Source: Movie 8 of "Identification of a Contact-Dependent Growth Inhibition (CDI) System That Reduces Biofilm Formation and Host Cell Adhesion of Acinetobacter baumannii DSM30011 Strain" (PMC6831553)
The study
The authors examine two contact-dependent growth inhibition (CDI) loci of Acinetobacter baumannii DSM30011. They produce the C-terminal domains of the CdiA proteins (CdiA-CT, the predicted toxic part) inside Escherichia coli, with or without the matching CdiI protein (predicted immunity protein), and follow the cells by live microscopy.

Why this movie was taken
It is the condition in which CdiA1-CT is induced together with its cognate CdiI1, to be compared with CdiA1-CT alone. The cells are E. coli MG1655 expressing RecA-GFP (green) alongside wild-type RecA. RecA is a homologous recombination protein reported to assemble into large intracellular structures when DNA is damaged, so the distribution of the green signal is used as a readout of DNA lesions. Cells grow in a microfluidic chamber at 37°C with arabinose in the medium as inducer. Single panel; the green signal appears overlaid on a grey transmitted-light image. One frame every 10 min, clock printed from 0 to 190 min. Scale bar 5 µm.

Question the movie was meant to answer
When CdiA1-CT and CdiI1 are produced together, how is RecA-GFP distributed in the cells over time, and how do the cells grow and divide?

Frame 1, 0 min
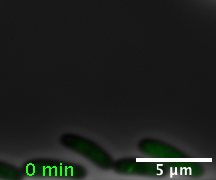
These *E. coli* cells carry RecA-GFP alongside wild-type RecA, while arabinose drives production of a predicted toxin, CdiA1-CT, and its partner CdiI1. Immunity proteins in other CDI systems typically bind their cognate toxin and block its activity. RecA normally polymerises on single-stranded DNA exposed at breaks or stalled forks. The filament promotes homologous repair and stimulates LexA self-cleavage, switching on SOS genes, including *sulA*, whose product blocks FtsZ ring assembly and so makes damaged cells elongate without dividing. The experiment therefore has two linked readouts: whether RecA gathers into large structures, and whether cells keep dividing. If CdiI1 protects, RecA should stay mostly dispersed and the cells should multiply.

At the start, a few cells lie along one edge of an otherwise empty chamber. They are smooth rods, with one fully visible cell about 4 µm long, so there is no filamentation. RecA-GFP is mostly diffuse through the cytoplasm, at levels that differ between cells. One cell has a compact, short bar of RecA-GFP, probably RecA at a spontaneous lesion or stalled fork, or a DNA-free storage assembly; a single frame cannot separate these. Since it is present at time zero, it gives a baseline and says little about the toxin.

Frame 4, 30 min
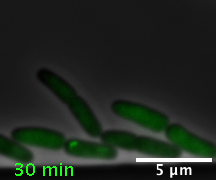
The cells are growing and dividing on schedule while both proteins are induced, so SulA-type division arrest is not evident. The tilted cell lengthens from about 4 to 6 µm, which implies a doubling time near 50 min, and then constricts at midcell, as does its neighbour along the chamber edge. Two other cells each complete division into normal-length daughters, one by 20 min and the other by 30 min.

RecA-GFP does assemble, but briefly. The bar present at time zero is gone by 10 min, which makes a stable storage body less likely. At 10 min a compact focus appears in the brighter upper cell and an irregular patch in one half of a cell along the chamber edge; both have dispersed by 20 min, and both cells go on to divide. The newborn daughter formed from the half that held the patch now has a bright focus near its new pole and a fainter patch at the other end. This turnover probably reflects RecA acting on occasional replication-associated lesions that are soon repaired, though 10 min sampling cannot exclude foci drifting out of focus. In other work, RecA foci at replication-dependent breaks usually last only minutes (PMC6028544). None of this yet tests CdiI1, because cells making CdiA1-CT alone in the study's comparison movie also divide and show occasional foci in their first 30 min.

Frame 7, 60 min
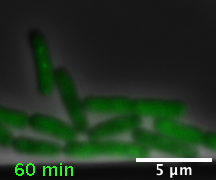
RecA keeps assembling and dispersing in individual cells without stopping their growth or, so far, their division. In the newborn daughter with the bright focus, RecA-GFP spreads by 40 min into elongated patches along the cell, then looks mostly diffuse by 50 min. The cell lengthens from about 3.3 to 5.4 µm, though it has not yet divided. RecA also forms a transverse band in its sister at 40 min, yet that cell constricts by 50 min and has divided by 60 min. This argues against sustained SulA inhibition.

In other work, RecA forms extended bundles during double-strand break repair; these short-lived structures may be similar, but could also mark stalled forks. Softer focus near the chamber edge may hide small residual foci.

The tilted cell and its constricting neighbour finish division by 40 min. One tilted daughter gains a focus at 50 min and has two spots at 60 min, while the bright upper cell, nearly 7 µm long, is constricting at midcell. Lesions therefore still seem to arise, but cells tolerate them. That is compatible with CdiI1 protection but not proof of it, since cells with CdiA1-CT alone are also still dividing at this age.

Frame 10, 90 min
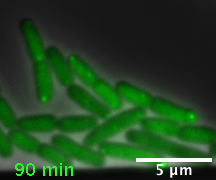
RecA assembles in more cells at once, most widely at 80 min, and is already dispersing again by 90 min while the lineage keeps multiplying, so any lesions are being handled without a lasting SulA-type block. The bright upper cell divides by 70 min, and each daughter has a RecA-GFP patch toward its new pole. By 80 min one daughter has two compact foci and the other several small ones; by 90 min both are constricting or already split. The long cell along the chamber edge has also divided. One of its daughters goes from a single patch at 70 min to several patches and polar foci at 80 min, then to mostly diffuse RecA by 90 min apart from spots at its poles, though it is still undivided.

Cells with little visible RecA structure divide as well, including the lower tilted daughter. The upper tilted daughter constricts while keeping midcell and polar foci. Such polar foci could be DNA-free RecA assemblies rather than repair sites.

Diffuse RecA-GFP brightens about 1.4- to 1.7-fold between 80 and 90 min in cells with and without patches, too similar a step to assign to SOS induction, and blur at 60 min may have hidden earlier structures.

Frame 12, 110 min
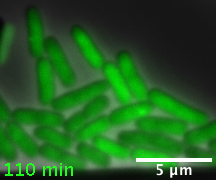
RecA is returning to a mostly dispersed state while the lineage keeps multiplying, the outcome expected if CdiI1 restrains CdiA1-CT. The daughter of the bright upper lineage that was nearly diffuse at 90 min forms a broad RecA-GFP patch at 100 min, then is diffuse again at 110 min, and it keeps lengthening, to about 3.2 µm. This rapid assembly and dispersal without growth arrest fits a brief repair episode, though the lesion itself is not seen; in other work, repair of a cut chromosome takes about 15 min in *E. coli* (PMC8443446).

The cell along the chamber edge that had many patches at 80 min has now split into two daughters with diffuse RecA, so those patches did not cause lasting division arrest. The long cell lying obliquely next to it, which held only fainter patches, has also divided, and one of its daughters carries a new focus. Several other cells also divide or constrict.

Most of the foci seen at 90 min, including polar ones, have gone, making stable storage bodies less likely; slightly softer focus could hide small ones. Diffuse RecA-GFP has risen most in the lineages that showed patches, roughly three- to fourfold since 70 min in the upper and edge cells, against about twofold in a neighbour without them. Mild SOS induction of *recA* is therefore plausible, although lineage differences in expression would look the same.

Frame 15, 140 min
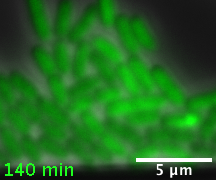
Most of the lineage still grows and divides with mostly diffuse RecA-GFP, consistent with CdiI1 keeping CdiA1-CT in check. The inner bright upper cell splits by 130 min, its constricted neighbour has separated by 120 min, and a cell in the group farther from the chamber edge elongates and divides by 140 min. In the cell carrying the new focus at 110 min, RecA spreads into a broad patch at 120 min and is diffuse by 130 min, while the cell lengthens from about 3 to 4 µm without visibly dividing yet.

One lineage differs. A cell that was diffuse at 110 min shows several RecA patches in one half at 120 min. After division, that daughter holds an intense assembly near midcell at 130 min, which becomes a pole-weighted body with an extension at 140 min, while its sister shows only faint mottling at 130 min and is diffuse by 140 min. The daughter still grows, from about 2.4 to 2.6 µm. RecA is probably persisting at an unresolved lesion inherited by one daughter; a storage assembly remains possible.

Crowding and softer focus could hide small foci, so the apparent dispersal elsewhere is less certain.

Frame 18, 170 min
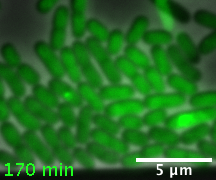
Most of the lineage keeps dividing with dispersed RecA, and sharper focus at 160 and 170 min makes that more certain, because no hidden crop of foci appears in the crowded cells. The bright cell that carried a RecA focus at 110 min has split by 160 min, and two bright neighbours side by side become four short daughters by 170 min. Continued division with dispersed RecA is compatible with CdiI1 protection.

The exception still holds its large RecA-GFP assembly after 40 min. The cell has grown from about 2.4 µm at 130 min to about 3.4 µm, without visible constriction, and is brighter outside the assembly. Its sister constricts at 160 min, when about 2.7 µm long, and has divided by 170 min, so division in the RecA-loaded cell appears delayed though growth is not blocked. That pattern makes persistent damage with SOS induction, which raises *recA* expression and SulA, more plausible; in other work even one repaired double-strand break postpones division by about 20 min (PMC8443446). The assembly lies near midcell from 150 min, which fits a polar storage body poorly. A single new compact focus in another cell at 170 min shows that RecA still assembles sporadically.

Dimmer cells without obvious foci have moved in from outside the field, so not every added cell was born here.

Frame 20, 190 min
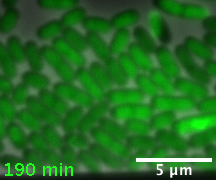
Most cells keep RecA dispersed to the end and some still constrict, while short RecA assemblies come and go. The compact focus seen at 170 min is gone at 180 min. By then a short bright bar has formed in a previously diffuse crowded cell, and patches have appeared in several cells at the colony front. The bar and the front-cell patches have largely dispersed by 190 min, though softer focus may hide remnants.

The exceptional cell retains its large assembly, now followed for about 60 min, without visible constriction although its sister divided by 170 min. RecA is bright outside it too, so persistent damage with SOS induction remains plausible. Bundles at some experimental breaks also last about an hour (reported in PMC6028544), so this may be a slow repair. The far end of the cell runs out of view.

Growth looks slower here: the four short daughters lengthen only about 10 to 20% in 20 min, well below the early rate. Crowding or nutrient limitation would fit both the slowing and the shortness of the cells, whereas a protein-expression burden by itself tends to make slow-growing *E. coli* larger (PMC4631207). Incomplete protection could also slow growth. In the study's toxin-alone movie, cells at this time are mostly about 3.5 to 7 µm long and RecA assemblies are also scattered, so the benefit of CdiI1 shows more clearly in cell division than in focus number.

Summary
RecA polymerises on single-stranded DNA at breaks or stalled forks, promotes repair and can trigger the SOS response, whose SulA protein blocks division. CdiI1 is expected to bind CdiA1-CT and prevent damage, though this movie shows neither protein directly. At 0 min, a few rods about 4 µm long hold mostly diffuse RecA-GFP, one with a short bar. By 60 min they have grown and divided into a small group, initially doubling in roughly 50 min. RecA foci, bands and patches form in individual cells, most widely at 80 min, and usually disperse within 10 to 20 min while the lineage keeps dividing. RecA is mostly dispersed again by 110 min. From about 120 min, one cell builds patches that one daughter inherits; that daughter keeps a large assembly from 130 to 190 min and does not visibly divide, while its sister divides by 170 min. By 190 min the others form a crowded layer of short rods, some joined by incoming cells, and growth seems slower.

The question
When CdiA1-CT and CdiI1 are induced together, RecA-GFP is mostly diffuse, with brief assemblies in a minority of cells at most times (more widely at 80 min) and one lasting assembly from 130 to 190 min. Cells grow and divide repeatedly without widespread filamentation. The movie answers this descriptive question clearly: 0, 60, 110 and 190 min show proliferation and largely dispersed RecA; 80 min shows the peak of small foci, and 140 and 190 min show the exception. Soft focus at 60, 140 and 150 min may hide small structures. It only partly addresses protection, because toxin activity and protein levels are not shown. In the toxin-alone movie, cells also divide during the first hour and have scattered RecA foci, but they then become longer, mostly about 3.5 to 7 µm at 190 min against about 2 to 3 µm here. With one field each, the contrast in division and length is clearer than any contrast in focus number.

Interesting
Only one daughter inherits the large RecA assembly. It keeps growing, to about 3.4 µm by 160 min, yet stays undivided after its sister has divided, with the assembly near midcell for most of the time. This suggests an unrepaired or slowly repaired lesion with delayed division, perhaps through low CdiI1 in that cell; a DNA-free aggregate is less likely but not excluded. I am confident of its persistence, not its cause. A DNA stain, an SOS reporter and tagged CdiI1 could separate these.

Cells become shorter, from about 4 µm at 0 min to often 2 to 2.5 µm at 190 min, as growth seems to slow. *E. coli* slowed by poor nutrients are smaller, whereas those slowed by useless protein expression are larger (PMC4631207), so nutrient limitation or crowding is the better guess. The shortening is fairly certain, the cause is not. Varying flow and testing uninduced cells would help.

RecA-GFP brightens broadly between 0 and 110 min, then levels off and declines slightly. From 70 to 110 min it rises about three- to fourfold in the lineages that showed patches but only about twofold in a neighbour without them. This may be mild SOS induction added to a general rise from slower dilution, focus or crowding; confidence is low to moderate. Constant-exposure imaging with a *sulA* reporter and a non-SOS control promoter could test it.

